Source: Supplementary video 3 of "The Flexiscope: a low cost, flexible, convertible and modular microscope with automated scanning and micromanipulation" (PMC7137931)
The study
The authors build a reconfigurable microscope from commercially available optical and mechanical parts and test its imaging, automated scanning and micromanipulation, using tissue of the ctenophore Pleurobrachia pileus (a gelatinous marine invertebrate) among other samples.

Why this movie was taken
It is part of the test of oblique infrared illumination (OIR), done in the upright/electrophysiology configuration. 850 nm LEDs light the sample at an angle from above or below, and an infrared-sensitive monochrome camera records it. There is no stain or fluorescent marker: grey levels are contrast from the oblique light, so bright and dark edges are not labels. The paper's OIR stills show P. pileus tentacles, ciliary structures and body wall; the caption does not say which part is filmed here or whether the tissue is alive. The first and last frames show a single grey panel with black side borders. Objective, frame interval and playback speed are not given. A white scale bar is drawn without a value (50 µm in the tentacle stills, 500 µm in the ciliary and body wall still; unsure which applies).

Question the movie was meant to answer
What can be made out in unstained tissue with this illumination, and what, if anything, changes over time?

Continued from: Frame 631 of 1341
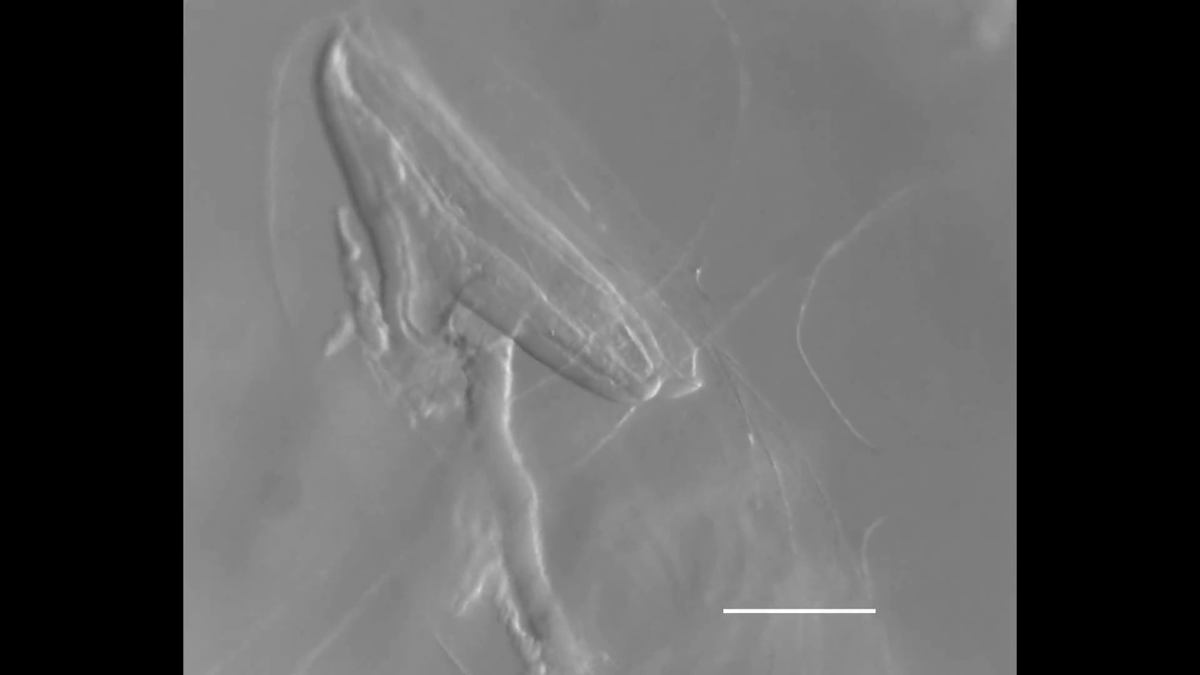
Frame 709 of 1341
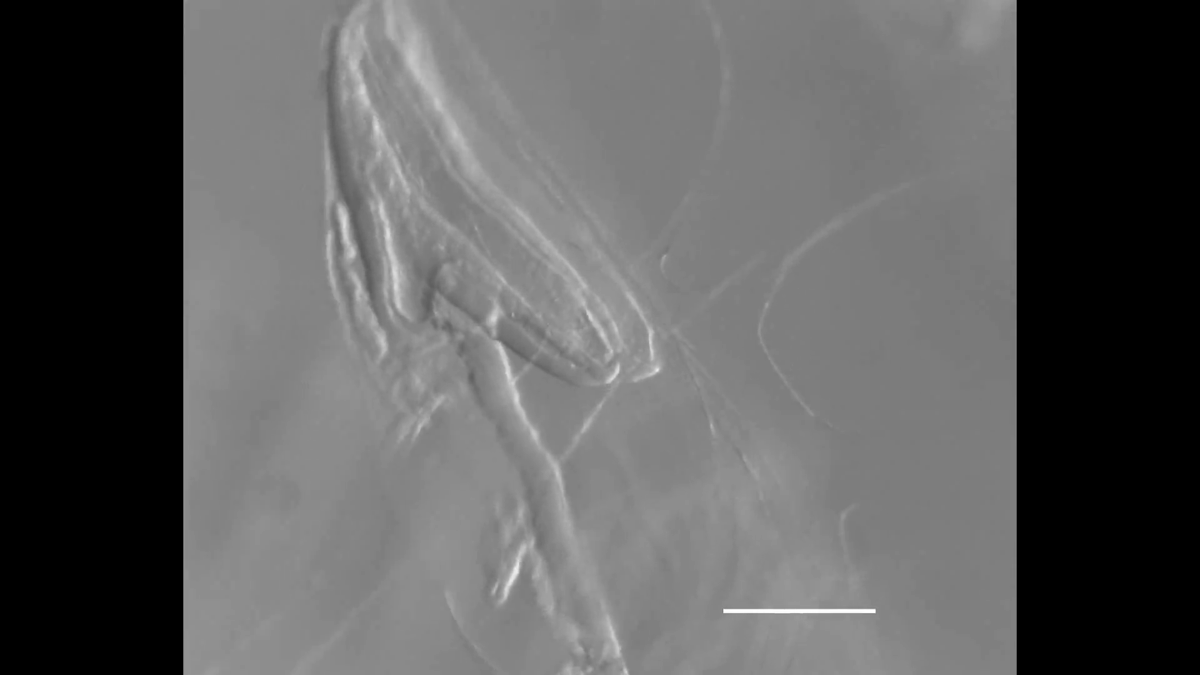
The tissue is pulled out lengthwise again in one quick step at the end, after resting almost still. The body narrows and its narrow end slides out of view, while the outer filament closes onto the ragged strip and the blunt end and curved thread move in from the other side. This nearly repeats the earlier squeeze, so strands sharing one soft gel, probably mesoglea, remain the best reading, and the earlier deformation was recoverable.

A fast pull after slow recovery and rest would suit episodic smooth-muscle contraction, probably outside the view because the visible body lengthens. Repeated handling or flow would fit too, so recurrence alone does not show living tissue.

The stalk swings toward the body's line and loses its S shape, leaving one sharp angle where the first thread visibly meets it. This reverses my doubt about that attachment and strengthens the case for a tether under tension. The ragged strands move with the tissue, without a resolved ciliary beat.

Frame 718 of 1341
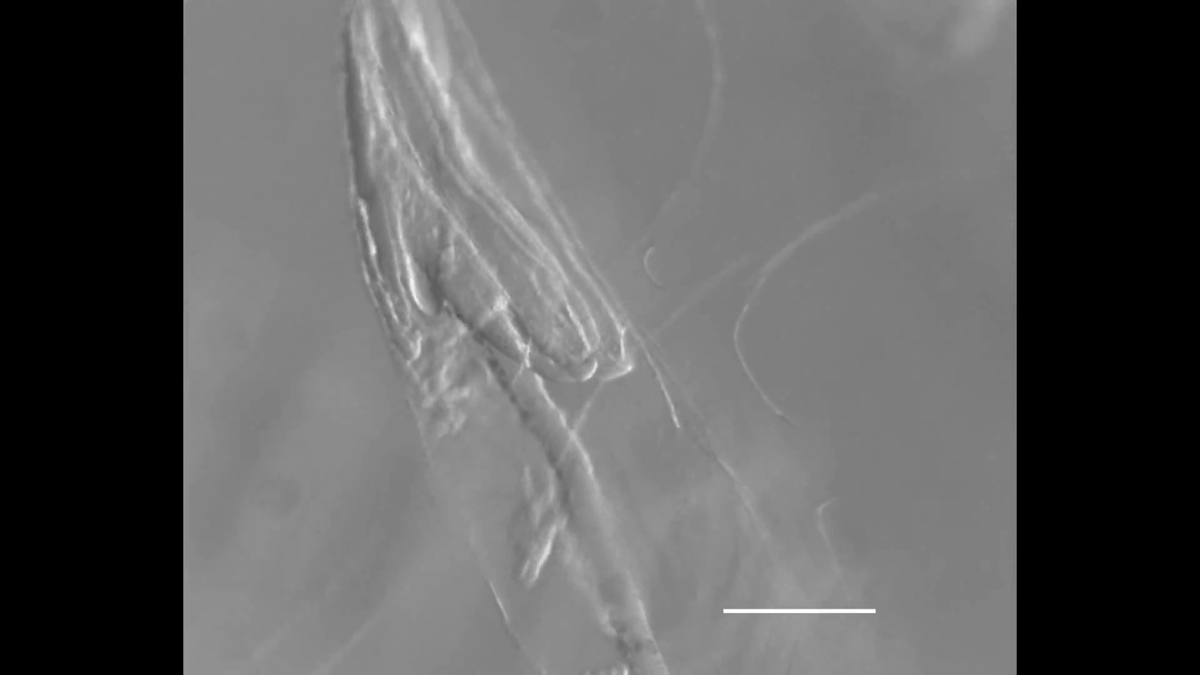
The tissue goes on being drawn taut along its length, steadily and without a pause or reversal. Loose threads at the blunt end and the outer filament on the opposite flank both close in, by up to a quarter of the scale bar, while the body narrows between them. The filament now lines up with the ragged strip's edge, and a thread on the other flank nearly continues the body margin. Such alignment is expected of strands sharing one stretched sheet or gel, probably epithelium over mesoglea. Smooth muscle outside the view or handling could supply the pull; nothing here separates them.

The stalk swings under the body's line, its angle opening as their gap closes. The tether's visible span shortens, and as in the first pull it crosses the stalk's face instead of ending at the edge. This strengthens the idea that the strand runs over the stalk, with the stalk bending where it crosses. The side tufts ride along without a resolved ciliary beat.

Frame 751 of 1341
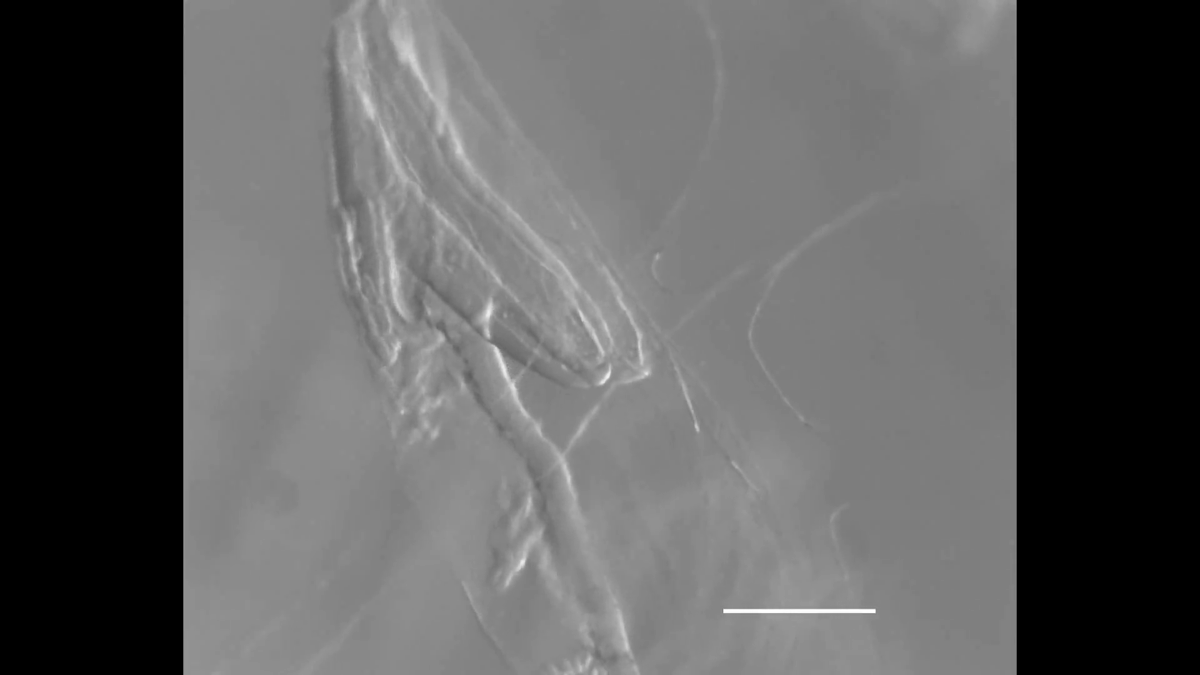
The lengthwise pull on the tissue peaks early in the interval and then eases, so the body, stalk and surrounding threads spread apart again. The body's narrow end edges back into view. The blunt end and curved thread swing one way while the outer filament and lower stalk swing the other. This second full cycle again looks like reversible stretching of gel, probably mesoglea. The return starts slowly and speeds up, whereas a suddenly freed gel should recoil fastest at first, so the pull probably lets go gradually. Relaxing smooth muscle outside the view would do that, but so would slow handling or changing flow.

As the gap reopens, the stalk's bend sharpens at the tether. A short bright strand between the stalk's upper part and the body, present since the start, stands out again; it may be a second attachment, or the stalk's own edge seen through the body's translucent margin. The tether nearly lines up with a thread beyond the blunt end, so it may be one long fibre passing behind the body. The comb-like strands at the lower stalk show no resolved ciliary beat.

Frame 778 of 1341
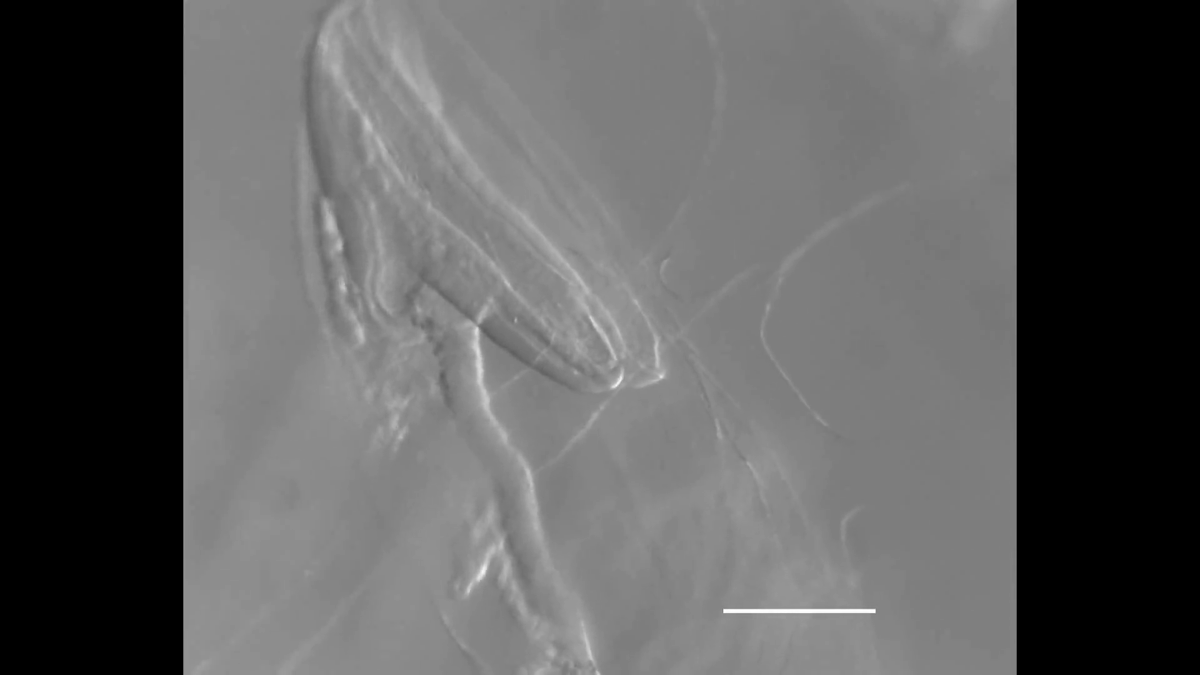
The tissue keeps relaxing from the second pull. The body's narrow end slides farther back into view and the body broadens. The lower stalk swings away by at least a quarter of the scale bar, while the blunt end and curved thread edge the other way. The pale outer filament separates from the ragged strip again and the stalk regains its shallow S, so the gel, probably mesoglea, returns along nearly the same path as before. The stalk now slows steadily, its middle dropping to about a third of its starting speed. With the faster phase just before, this suggests a pull that let go over a short time, through muscle outside the view, handling or flow, and left viscous gel to creep back.

The stalk hinges near the short bright strand, which still meets its upper corner, as a second attachment would. Both finer threads show longer spans as the gap widens. The second can now be followed across the body's translucent edge, so part of this lengthening is probably exposure, not stretch. The first still meets the stalk's bend and roughly lines up with the thread beyond the blunt end, consistent with one long fibre. The ragged strands show no ciliary beat.

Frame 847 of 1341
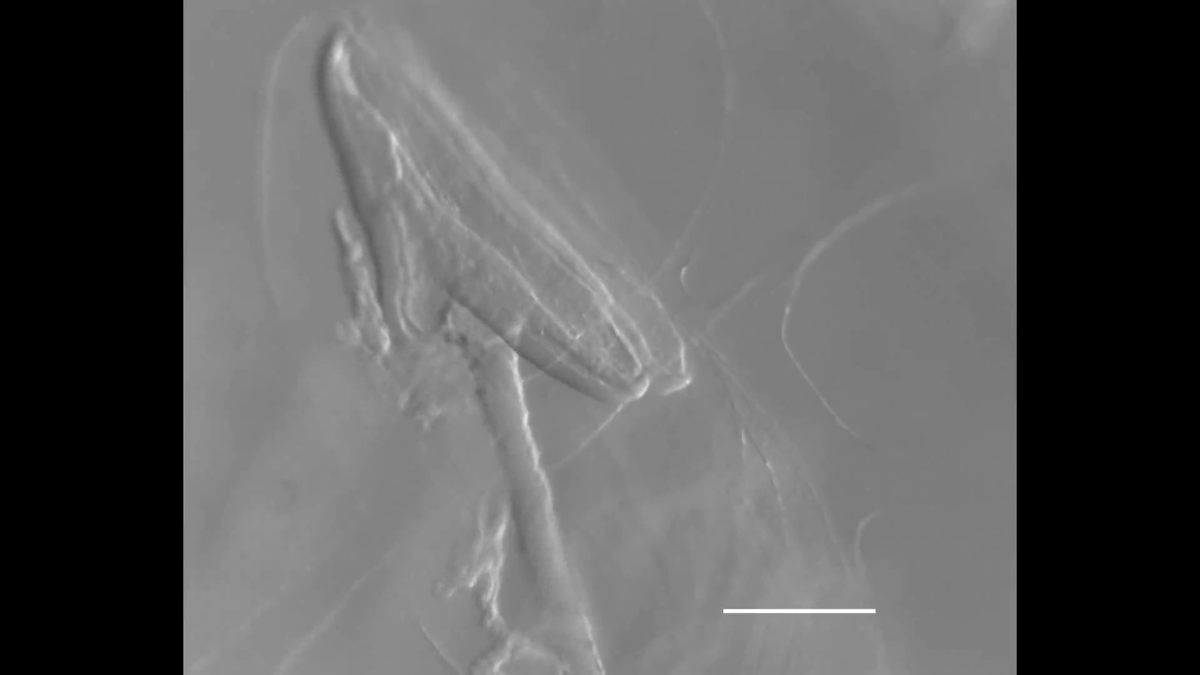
The tissue first finishes recoiling from its second pull, then the stalk straightens in one quick step near the end. During the recoil the body's narrow end comes fully into view and the pale outer filament bows well clear of the ragged strip, as expected of soft gel, probably mesoglea, spreading as tension falls.

The late step is different: within three frames the stalk's upper end and the junction clump swing toward the blunt end and down the stalk, by nearly a fifth of the scale bar, and the S shape disappears, while the body shifts only slightly and keeps its outline. This resembles the first straightening, only larger, and does not accompany a lengthwise pull on the body. A tug along the stalk from outside the view fits best, since it also draws the junction down. The first thread still reaches the stalk's edge, at a small notch, so my view that its tension sets the bend is weaker; the junction's position probably matters too. Muscle could pull this fast, but so could handling, and no thickening is clear. The ragged strands beside the lower stalk rearrange with it, without a resolved ciliary beat.

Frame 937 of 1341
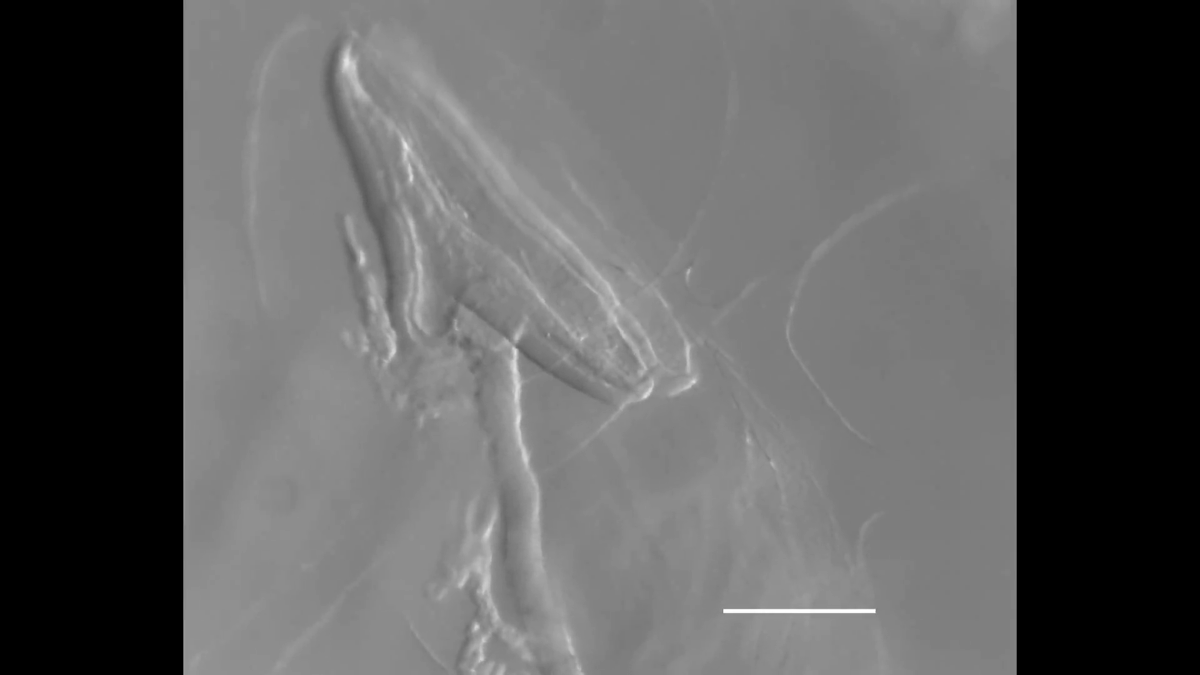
The stalk slowly bends back after its quick straightening, while the body stays almost still. Its upper end holds position as its lower part swings away from the body, by roughly a seventh of the scale bar in the middle and more toward its visible end, most of it in the first half, then settling. Fast straightening followed by slower, decelerating return is what an elastic strand in viscous gel, probably mesoglea, would do after a brief tug. A muscle twitch and relaxation would also fit, but no thickening is visible.

The angle re-forms where the first thread still meets the stalk. This partly restores the idea that the tether helps set the bend, since the junction hardly moves this time. The outer filament also drifts away from the body, so the relaxation probably extends beyond the stalk. The ragged strands follow the stalk and a short comb-like row becomes clearer below, without a resolved ciliary beat.

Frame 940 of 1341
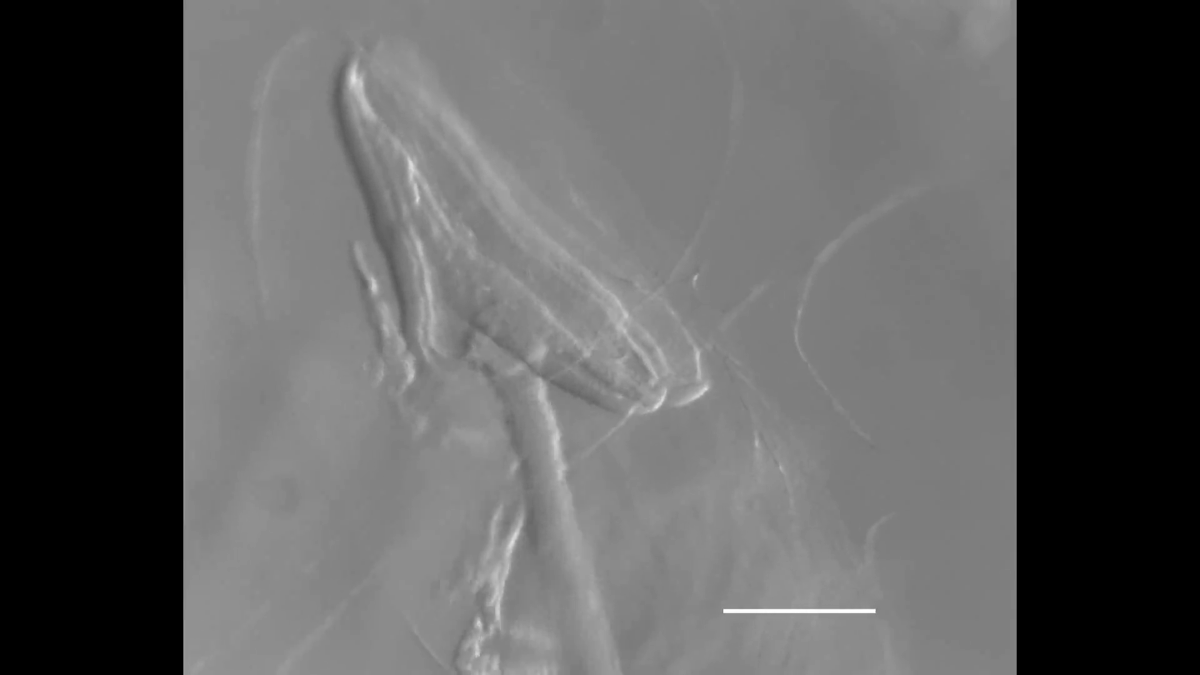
The stalk straightens abruptly again, within about three frames, and the body is probably dragged along with it. The lower stalk swings toward the blunt-end side by roughly a quarter of the scale bar, and the junction moves about as far, that way and down the stalk. The body follows by about a tenth, with almost no change in length, while the outer filament and out-of-focus material hardly move. A tug along the stalk from beyond the view fits best, because it would pull out the bend and draw the junction after it, whereas a knock to the preparation or bulk flow would move everything. It also explains why the ragged strands beside the stalk line up lengthwise.

Smooth muscle in the unseen stalk could pull this fast, but so could handling; the visible stalk neither clearly thickens nor thins. The first thread stays straight over a shorter visible span although the bend is gone, so it may be elastic or slide past the stalk. No ciliary beat is resolved.

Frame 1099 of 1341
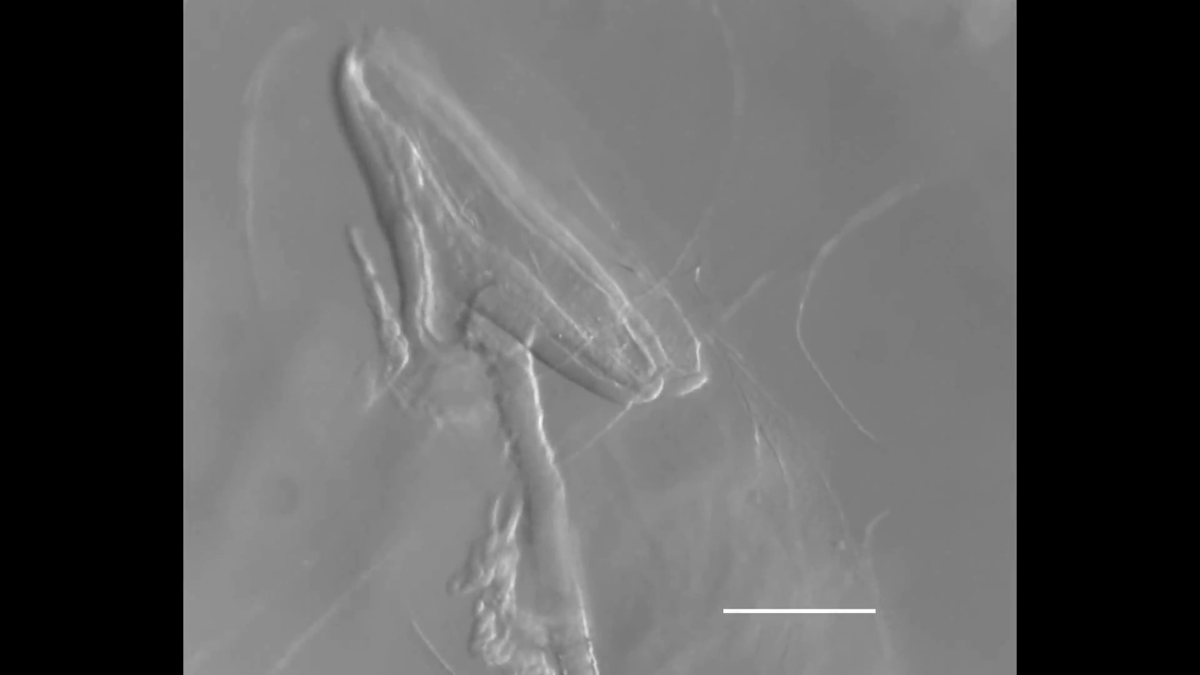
The tissue recovers from the abrupt tug in two phases. Within the first three frames the body springs back most of the way it was dragged and the junction part of the way, while the stalk stays straight; then the lower stalk creeps away from the blunt-end side by roughly a seventh of the scale bar, slowing late. That supports a short pull along the stalk from beyond the view, with quick elastic recoil of the body and slow return of strands in viscous gel, probably mesoglea, though slow muscle relaxation would look similar. About midway, a small jolt shifts body, stalk and out-of-focus material together without straightening the stalk, so the preparation was probably knocked or the fluid moved; this is unlike the tugs.

As tension falls, the ragged strands lose their lengthwise alignment and bunch into a clump, as slack epithelium or mucus would. The stalk's upper edge looks more crinkled, possibly from slackening, though sharper focus may contribute. A shallow angle re-forms where the first thread meets it, so the tether probably still helps set the bend. The stalk neither clearly thickens nor contracts, and no ciliary beat is resolved.

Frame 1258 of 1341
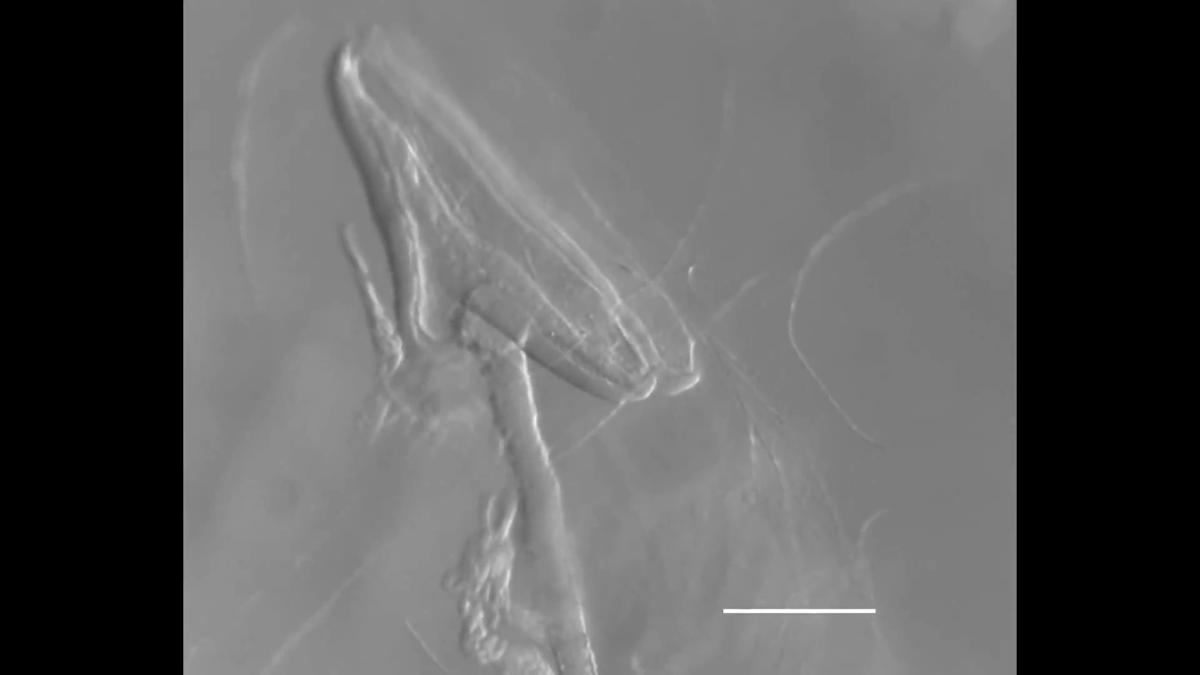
The stalk straightens once more early in the interval, then slowly relaxes almost to its starting position. After some 12 quiet frames its lower end swings toward the blunt-end side by roughly a seventh of the scale bar, nearly all within six frames, and the bend at the first thread opens. The ragged strands are displaced the other way, widening their gap from the stalk. The junction dips slightly down the stalk, which again suggests a tug from beyond the view, but a weaker one, because the body is hardly dragged. The stalk also blurs briefly, so part of the swing may be a tilt in depth.

The return takes most of the remaining frames and restores the angle where the thread still meets the stalk. This repeated recovery supports an intact tether and elastic fibres in viscous gel, probably mesoglea. Intermittent muscle pulling or handling remain possible. Around the tug, a small particle runs up between the threads beyond the blunt end and turns back at nearly the same place as the earlier one. Two particles on one looped path suggest steady circulation of fluid there, as a ciliated lining could drive, but no cilia are resolved. The strands draw back beside the stalk without a resolved ciliary beat.

